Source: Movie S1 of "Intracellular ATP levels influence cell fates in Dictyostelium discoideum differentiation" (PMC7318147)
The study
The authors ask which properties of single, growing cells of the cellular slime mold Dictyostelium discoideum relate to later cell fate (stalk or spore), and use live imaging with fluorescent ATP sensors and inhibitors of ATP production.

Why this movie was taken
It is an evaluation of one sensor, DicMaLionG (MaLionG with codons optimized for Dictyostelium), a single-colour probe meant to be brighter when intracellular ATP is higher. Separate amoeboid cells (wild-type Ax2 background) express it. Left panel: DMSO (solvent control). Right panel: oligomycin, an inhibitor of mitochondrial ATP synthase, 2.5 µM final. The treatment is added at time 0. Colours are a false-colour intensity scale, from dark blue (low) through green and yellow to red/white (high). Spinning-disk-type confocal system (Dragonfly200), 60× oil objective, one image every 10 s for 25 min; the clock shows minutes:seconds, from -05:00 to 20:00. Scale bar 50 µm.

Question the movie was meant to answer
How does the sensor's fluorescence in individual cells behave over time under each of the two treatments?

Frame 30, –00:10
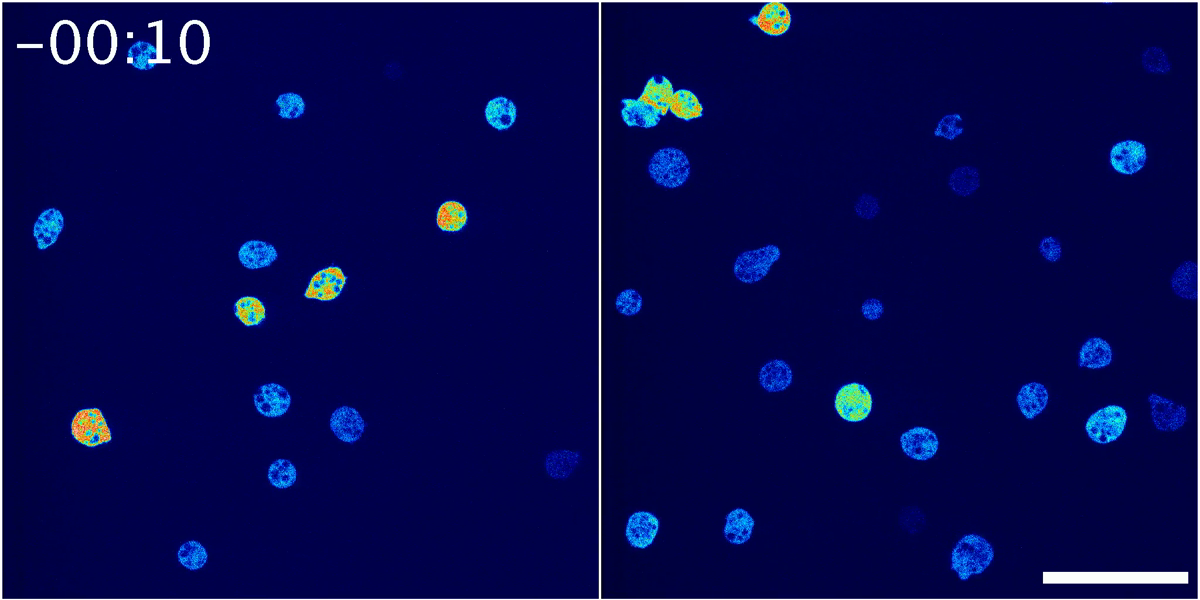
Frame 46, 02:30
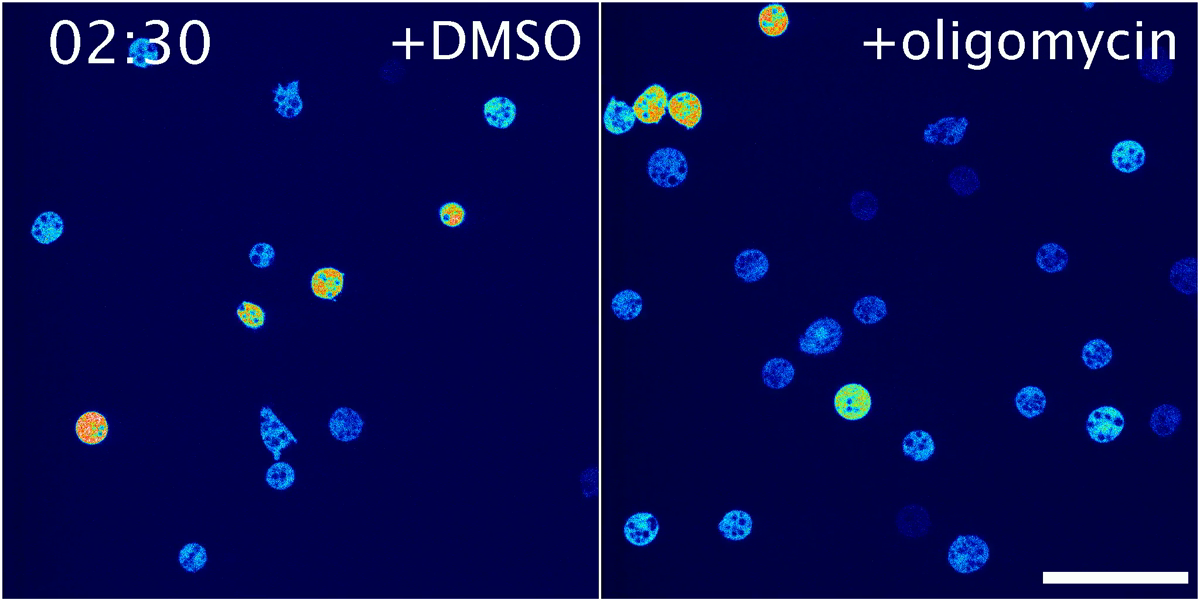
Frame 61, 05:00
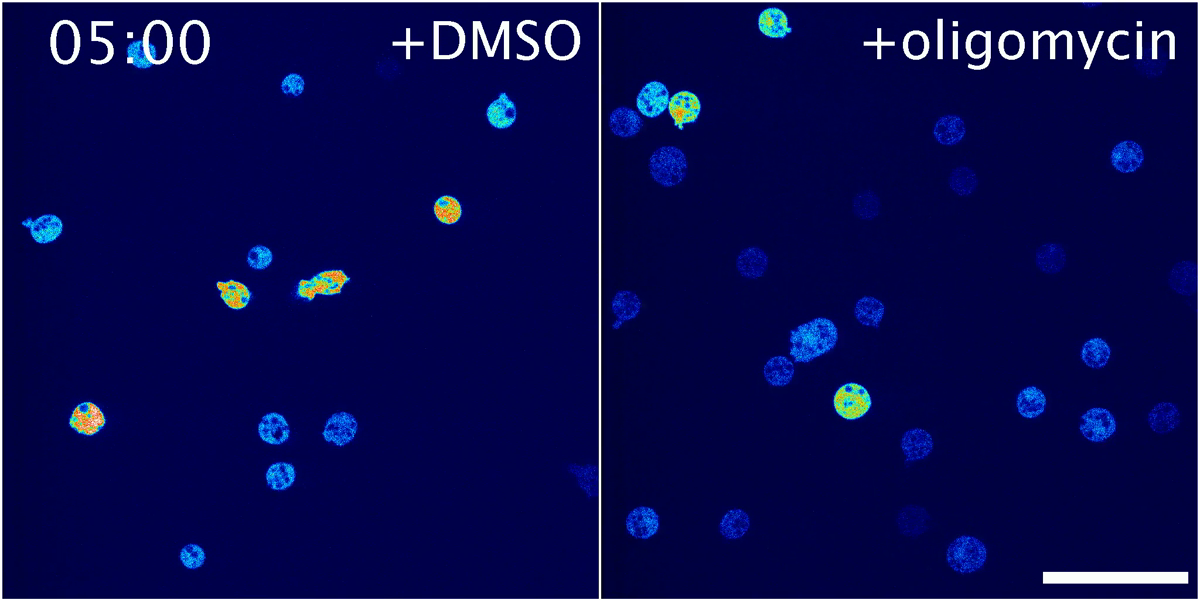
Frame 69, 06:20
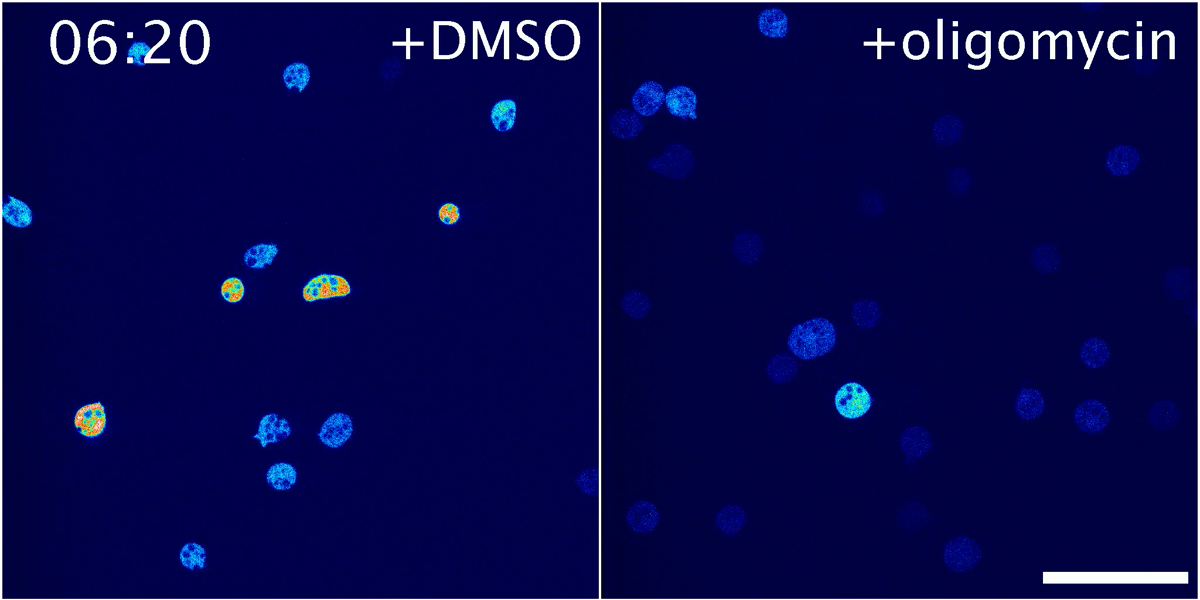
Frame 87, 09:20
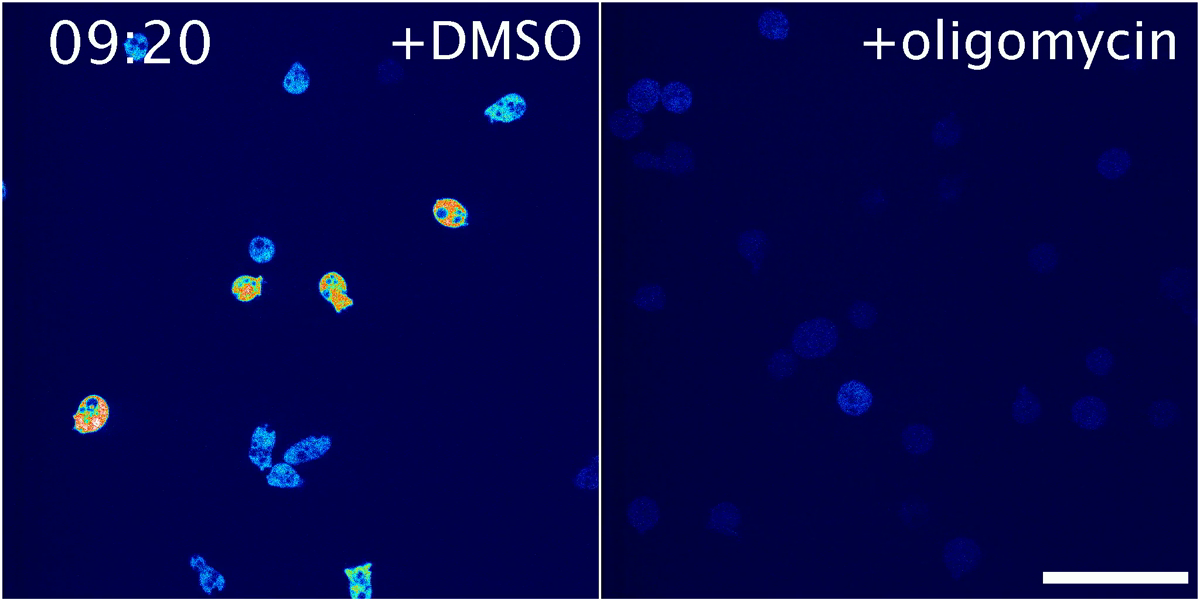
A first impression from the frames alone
Each cell falls steeply on its own clock, even when cells touch. Frames: signal holds for almost four minutes. Cells then drop within a minute or so at different times between about 04:00 and 08:00. The three touching cells fall one after another, although they share the same local medium. The lower-central cell starts below the top cell yet outlasts it by more than a minute. Starting brightness therefore does not set the delay. Inference: the delay may report a private reserve, glycolytic capacity, ATP demand or inhibitor uptake. A steep fall after a plateau would also fit a buffer running out, or ATP crossing the sensor's sensitive range. The study asks which single-cell properties relate to fate, so this delay could be such a property.

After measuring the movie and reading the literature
Poisoned amoebae dim at different moments
In one field of 25 slime mold cells given a drug that blocks ATP production in mitochondria, the ATP-sensor signal held for about four minutes and then fell at different moments, with half-falls 4.5 to 6.0 minutes after the drug in 23 cells and later in two, and the three touching cells did not fall together.

What cannot be settled comes first: these movies hold no measure of drug uptake, glycolysis, pH or fate, and one field per sensor, so the cause of the delays is untested.

What is seen is solid. Colour was turned back into approximate intensity with the bar of Fig. S2A and 25 of 27 visible amoebae were followed. All kept their signal for about four minutes after oligomycin and then lost most of it. Half-fall came at 4.5 to 6.0 min in 23 of 25 cells, with two later at 6.5 and 6.9 min. Most cells are thus fairly close together, and the long tail is two cells. One of these landed in the field just after drug addition, so its exposure may differ. Left and right halves of a cell agree well (r 0.93), and rescaling the colours keeps the order. None of 11 DMSO cells fell this way between 3 and 8 min.

The touching trio fell at 4.5, 4.9 and 5.6 min, also in cell cores. This is one group with two contacts, and the first step is within the timing error of the first cell. A straight front across the field finds no support, but cells near the edge tend to fall early (rho -0.44, p 0.03; -0.37, p 0.08 without the late arrival). Uneven delivery or local depletion of drug is therefore not excluded.

In Movie S2 six of eight tracked cells could be timed with a ratiometric sensor. They reach half-fall between 2.5 and 6.8 min, so the lack of synchrony is not peculiar to one sensor. This movie has an upward step at drug addition, its timing error was not measured, and two merging cells partly recover.

The reader's remark that starting brightness does not set the delay agrees with the measurement (rho -0.31, p 0.13), but brightness mixes sensor amount with ATP. In Movie S2 higher starting ratio and larger area both go with later falls, in six cells; area shows no link in the main movie. Reserve, demand, glycolysis and uptake all stay open. Acidification may add to the fall of this citrine-based sensor. The steep fall does not by itself show a buffer running out.

The paper uses the movie to show that the probe works. Fig. S2B and S2D plot mean and SD, with the spread visible as error bars. The nearest paper opened plots single-cell ATP falls in yeast after respiration is blocked. What remains new is small: the spread of delays in this amoeba, and different timing in one touching trio.

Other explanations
1. Drug front or uneven mixing. Against: no linear gradient, unlike times in close cells. For: the edge-early trend above, and weak later timing at higher local density (rho 0.35, p 0.08). Deciding test (dye in the added drug, or perfusion) cannot be run. About 20%.
2. Different uptake or target engagement with equal reserves. Not separable here. About 30%.
3. Acidification of a citrine-based sensor (construct). End signal is 0.14-0.40 of plateau, while the mean FRET ratio falls only about 16% (Fig. S2D); the two scales are not directly comparable. Deciding test (pH reporter or dead sensor) cannot be run. About 25% as main contributor.
4. Focus, rounding, bleaching. DMSO cells keep their signal from 3 to 8 min and trio cores fall too. Against me: segmented area shrinks to 0.51-0.91, perhaps from dim edges. About 3%.
5. Colour-scale or threshold illusion. Rescaling keeps the order. Without floor correction brightness seems linked to delay (rho -0.50, p 0.01), after it not (rho -0.31, p 0.13). About 2%.

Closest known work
Nearest: PMC10793178 (passages opened). ATP FRET sensor in single yeast cells, antimycin A; a sharp fall in respiring cells, single-cell traces plotted, variable responses to 2-DG discussed. Same: cells differ in ATP fall after metabolic block. Differs: organism, drug, response size rather than delay. Left as new: only a measured spread of delays in Dictyostelium and different timing within one touching trio.
PMC9623536 (passages opened): same group, DicMaLionR, same drug dose, every 10 s; reports the fall. Its Fig. S2 could not be seen, so single-cell timing there is unknown.
PMC3541538 (passages opened): single neurons differ by developmental class in their ATP response to oligomycin.
PMC10000496 (passages opened): MaLionG-based dual sensor, oligomycin in HEK293T, cytosolic signal rose about 10%.
PMC6310285 (passages opened): primer noting large ATP variability in clonal cells.
PMC4185378 (search result only): ATP diversity among bacteria.

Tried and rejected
Plane and quadratic maps of position: not significant. Moran's I about 13 um: 0.39, p 0.04; without the late arrival -0.04, p 0.47. Distance from panel centre: rho -0.44, p 0.03, not rejected. Local density: rho 0.35, p 0.08. Area: rho -0.002. Pre-drug speed and area in 22 of 25 cells with usable tracks: rho -0.37, p 0.09 and -0.15, p 0.51. Brightness link before floor correction: an artefact of the floor. Many tests were tried and p values are uncorrected.
Movie S2: two merging upper-left cells were not timed; as one region they went from 0.43 to 0.36 by 4 min and later partly recovered to about 0.40, so not every cell collapses. The oligomycin panel steps from about 0.473 to 0.507 at time 0 and DMSO does not; baselines were taken after it.

